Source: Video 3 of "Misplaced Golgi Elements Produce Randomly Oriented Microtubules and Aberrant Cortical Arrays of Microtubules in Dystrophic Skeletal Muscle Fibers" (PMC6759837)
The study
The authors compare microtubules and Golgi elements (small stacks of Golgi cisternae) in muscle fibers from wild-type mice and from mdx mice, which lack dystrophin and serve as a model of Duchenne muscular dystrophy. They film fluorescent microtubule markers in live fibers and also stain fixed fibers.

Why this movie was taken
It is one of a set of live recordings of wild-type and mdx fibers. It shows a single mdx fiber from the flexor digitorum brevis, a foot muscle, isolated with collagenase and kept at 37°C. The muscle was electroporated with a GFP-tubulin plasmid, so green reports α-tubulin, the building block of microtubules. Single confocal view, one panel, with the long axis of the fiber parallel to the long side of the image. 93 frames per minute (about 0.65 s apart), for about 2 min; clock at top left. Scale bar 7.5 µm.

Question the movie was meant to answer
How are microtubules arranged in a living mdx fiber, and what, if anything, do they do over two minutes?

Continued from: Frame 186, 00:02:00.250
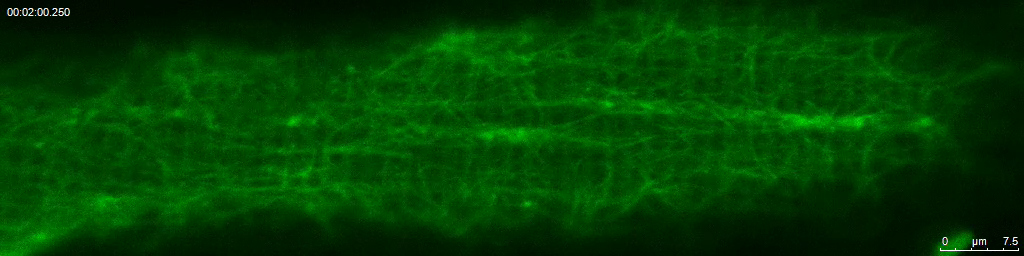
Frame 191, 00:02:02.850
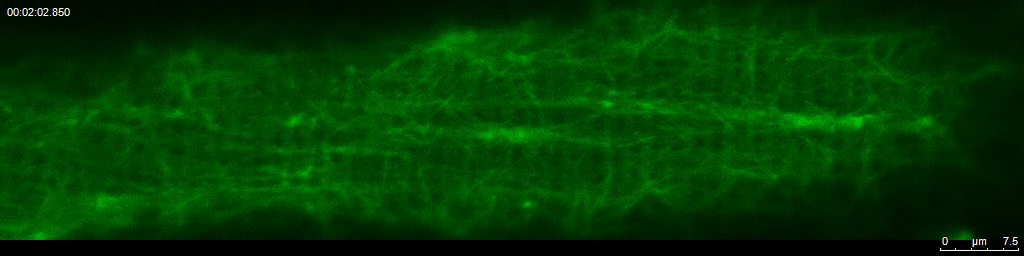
The mdx fiber holds its microtubule framework through these last 2.6 seconds, when a plus end would add only about 0.3 to 0.8 µm at the quoted rates. The thick bundle near the tapering end, the central patch and the arching strand far from the taper keep their places. Near that arch, a small tubulin-rich spot dims without moving; signal around it softens too, so a focus drift or noise explains this at least as well as polymer loss. The lowest strip of the fiber is missing only because the final image is incomplete.

Over the whole recording, this fiber's main tracks, disordered but with some transverse and sarcomere-spaced order, outlast two minutes without net extension. Its fine microtubules do turn over: the strand near the tapering-end bundle that shortened from about 23 to 33 s and regrew, and the strands that lengthened between about 50 and 100 s, are the best examples. Lasting bundles could still exchange subunits or individual microtubules internally, and one mdx fiber alone cannot attribute their stability to missing dystrophin.

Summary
Muscle fibers lack a single centrosome. In other work, their microtubules grow from scattered Golgi elements and nuclear envelopes, and filament crossings in mouse foot-muscle fibers mark nucleation sites (PMC10171867). In this mdx fiber, thick longitudinal bundles and star-like foci, probably nucleation or anchoring sites, hold a mesh of finer, mostly oblique microtubules.

The bundles, central bright patch and main foci kept their positions from 0 to 122.85 s; the bundle tip moved less than about 0.2 µm, and the fiber did not contract. Fine strands turned over around them. One strand near the tapering-end bundle shortened by about 3.5 µm from 23 to 33 s (about 0.35 µm per second), regrew at about 0.1 µm per second and shortened again by 60 s. Between about 50 and 100 s, several other strands lengthened by 1 to 3 µm at 0.06 to 0.2 µm per second: one transverse strand from the fiber edge, one near the cortical cluster, one between the central patch and the bundle, and one leaving the bundle. These fit dynamic instability.

The signal fell and recovered twice before a final decline, so focus wandered as well as any bleaching, and general fading is not evidence of disassembly. A focal excursion lasting about one scan at 109 to 110 s produced an apparent rearrangement that reversed within a second.

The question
The movie answers the question fairly well. The arrangement is a dense, disordered network of oblique, curved and crossing microtubules, with persistent longitudinal bundles and some transverse strands. The framework is stable for two minutes, while individual fine microtubules grow and shorten within it. A tilted filament in a drifting focal plane could mimic slow growth, but the ends kept moving steadily while the overall signal dipped and recovered, and one advanced while it was steady. Uniform GFP-tubulin cannot show exchange inside the bundles. In the study's EB3-GFP recording of another mdx fiber, however, growing tips move at about 0.15 µm per second, many of them along longitudinal tracks, so bundles probably hide growth. The companion wild-type recording shows straighter transverse and longitudinal tracks, and its pattern also changes over two minutes. With so few fibers, neither disorder nor stability can be attributed to missing dystrophin from these movies alone.

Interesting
Faint transverse bands repeat at just under 2 µm and become clearer between about 30 and 80 s. Sarcomeres may still position short microtubules or soluble tubulin without dystrophin. I am sure of the periodicity, less of its cause; a slow change of imaging depth may account for its growing clarity. Co-imaging a Z-disc marker, then depolymerizing microtubules with nocodazole, would separate these sources.

The most prominent bundle lies near the tapering end and keeps its blunt tip. It may be anchored near the myotendinous junction, where force leaves the fiber. Its persistence is clear; the anchoring is a guess. Junction markers, surveys of many fiber ends and laser cutting of the bundle would test it.

One fine strand shrank and regrew along the same path. Something may guide or rescue it there, perhaps older microtubules or a crossing that stops depolymerization. My confidence in the cycle is good, in the rescue site low. Two-colour imaging of EB3 and tubulin, with a Golgi marker, would show whether rescues cluster at crossings or Golgi elements.

